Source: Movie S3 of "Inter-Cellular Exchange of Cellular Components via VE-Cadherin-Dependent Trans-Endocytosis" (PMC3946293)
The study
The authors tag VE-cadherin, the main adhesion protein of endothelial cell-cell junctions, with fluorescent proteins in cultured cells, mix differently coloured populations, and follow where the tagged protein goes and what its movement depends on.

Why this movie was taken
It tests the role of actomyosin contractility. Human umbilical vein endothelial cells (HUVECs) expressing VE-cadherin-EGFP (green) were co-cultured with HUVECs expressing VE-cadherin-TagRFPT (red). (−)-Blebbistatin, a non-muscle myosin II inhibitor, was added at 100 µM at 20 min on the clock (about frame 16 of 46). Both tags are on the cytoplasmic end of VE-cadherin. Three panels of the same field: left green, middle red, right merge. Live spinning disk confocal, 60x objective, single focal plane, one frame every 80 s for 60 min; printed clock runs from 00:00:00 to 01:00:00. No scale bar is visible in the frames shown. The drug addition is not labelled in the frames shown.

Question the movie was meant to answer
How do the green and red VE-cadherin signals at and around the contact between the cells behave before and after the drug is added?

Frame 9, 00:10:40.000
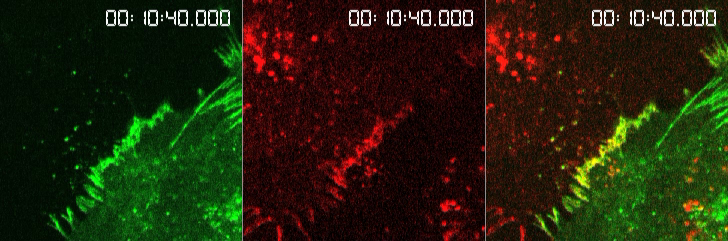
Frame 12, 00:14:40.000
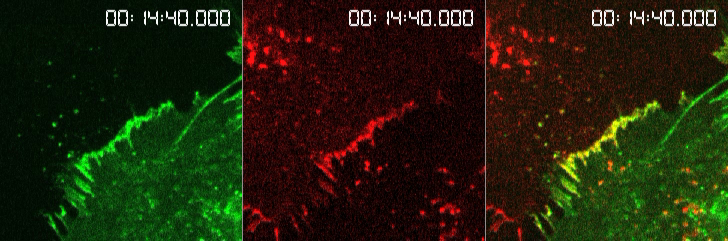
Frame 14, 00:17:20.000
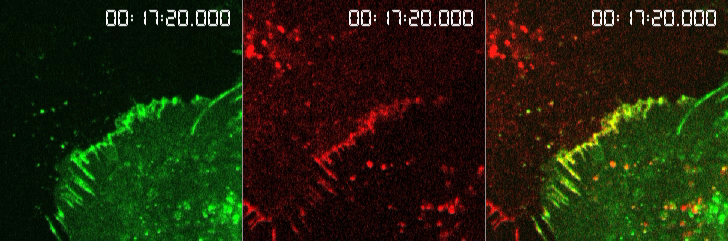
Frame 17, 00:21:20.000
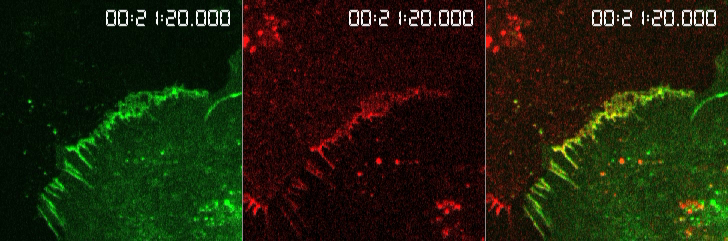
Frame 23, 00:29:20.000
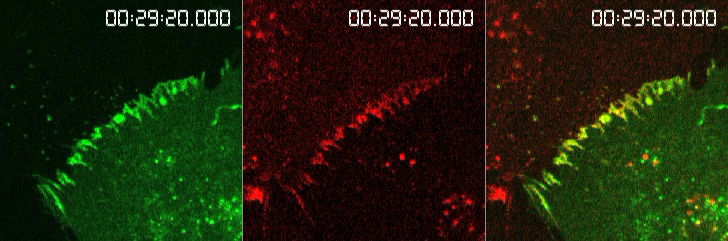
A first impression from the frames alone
Paired-cadherin puncta may be left on the trailing side of a moving junction, so junction movement could set the direction of transfer. Seen: as the junction tightens and shifts toward the neighbour before the drug, a group of TagRFPT puncta that also carry EGFP stays behind inside the EGFP cell. After the drug, the upper net narrows, its outer margin is lost and the lower-middle border moves into the EGFP cell. Faint EGFP specks then lie on the opposite side, over the neighbour, beside the retreating net. Inference: the two cells may be one system in which a receding overlap strands bits of paired membrane, with the recipient set by which way the contact moves. Myosin might then act mainly by moving the junction rather than by driving uptake itself. The specks are dim and the field and focus shift at drug addition, so this is a hypothesis from one junction.

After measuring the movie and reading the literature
Moving cell border leaves paired cadherin dots behind
As the border between two blood-vessel cells shifted in one movie, dots carrying both cells' adhesion protein stayed behind on the side it left, but some donor dots also appeared on the side it was moving into, so whether movement decides which cell keeps the protein remains untested.

The decisive test, junction movement varied with and without myosin, cannot be made from this movie: drug and reversal coincide in one junction, and there is no vehicle control.

Two endothelial cells share a VE-cadherin junction that shifts toward the red neighbour at roughly 11-20 min and back toward the green cell after blebbistatin. The first reader proposed that paired cadherin is stranded behind it, so that movement sets the recipient.

The stranding picture is seen. At frames 6-11 the inner edge of the band loops, detaches and breaks into red puncta that also carry EGFP, and they stay while the junction leaves. In frames 8-15 the edge moved 3.3 px/frame, inner puncta 0.55 and outside green specks 3.6. In frames 22-29 the edge went back 1.1 px/frame with the inner dots, while outside specks moved the other way. Dots therefore separate mainly on the side being vacated, and that side switches.

Whether movement sets the recipient is not shown. Of 14 strictly tracked outside births, 6 arose at an advancing edge, 6 at a retreating one and 2 at a nearly still one; both inside births were trailing. Of the 5 leading-side births in frames 9-16, however, only 2 passed 15 px during the advance. Looser counts lean to the trailing side, 13 against 5 with 1 still and 41 against 24 with 6 still (noisy), so a bias is possible. My strict outside rate did not drop at once on drug addition (4.7 then 5.0 per 10 min) and fell only later.

The paper's Fig 5B, the same field, marks transferred dots on both sides. Fig 5C gives 31 EGFP-to-neighbour events in 20 min before the drug, 16 in the first half and 15 in the second while the border advances over the recipient, and 14 in 40 min after it. The pre-drug part argues against movement as the only rule; the fall is confounded with the drug. In other movies, 2 of 4 opened show material left on the vacated side, by eye; a Rac1-DN contact shifts with almost none.

The best reading is the authors' own: either cell can pull paired membrane in, with displacement exposing the products and perhaps biasing where they end up. Pulling and internalisation were not tested here. Trailing-end internalisation of VE-cadherin, a minority from the neighbour, is published (PMC4947187), and followers engulf leader membrane (PMC13404086). What is left is a two-colour switch of side in one junction. Limits: single plane, 80 s sampling, a field shift at the drug, compressed video, tracks only partly checked by eye, births not normalised to edge exposure.

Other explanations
1) Movement biases the recipient on top of pulling, about 25%. For: 13 v 5 loose births, the inner cluster shed during the advance, S1 and S4 Rac1-CA, post-drug transfers coinciding with the retreat. Against: strict births 8 v 6; Fig 5C shows no dip before the drug while the border advances over the recipient; S4 Rac1-DN.
2) Movement alone sets the recipient and myosin acts only by moving the junction (the reader's full claim), about 8%. For: as above. Against: 6 of 14 strict outside births at an advancing edge; Fig 5B dots on both sides; Fig 5C falls while the border retreats. The last is confounded by the drug.
3) Artefact or remnants on the surface, own vesicles, focus change at frame 17, about 7%. Against: EGFP comes only from the other cell, several tracks last 15-21 frames. For: single focal plane, no proof of internalisation, tracker breaks at frame 17.

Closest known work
Nearest opened: PMC4947187 (Dorland 2016, opened by keyword). Same: junctions under unbalanced pull move toward the cell pulling away, VE-cadherin is internalised from trailing ends, and 9% of internalised vesicles came from the neighbour. Differs: mostly own-cell endocytosis, and in the passages read no comparison of two-colour transfer direction with junction velocity. PMC3946293 (source, opened): same dots and force-imbalance model, no motion analysis. PMC13404086 (opened by keyword): leader membrane engulfed by followers with VE-cadherin internalised into them. Abstracts only: PMC8110786, PMC5557494. Hayer 2016 not opened. Left as new: only the two-colour observation, in one junction, that the side of separation switches when the junction reverses.

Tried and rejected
Rejected: strictly trailing-side appearance (6 of 14 strict outside births at an advancing edge); post-drug specks as wholly pre-existing (2 of 10 tracks were); panel misregistration. A check birth counts are noisier (flicker, spike tips) but are reported because they lean against my reading. Whole-box cross-correlation was not used as a drift correction: regions moved differently and correlations fell to 0.31. My earlier remark that it followed the printed clock was unsupported and is withdrawn.

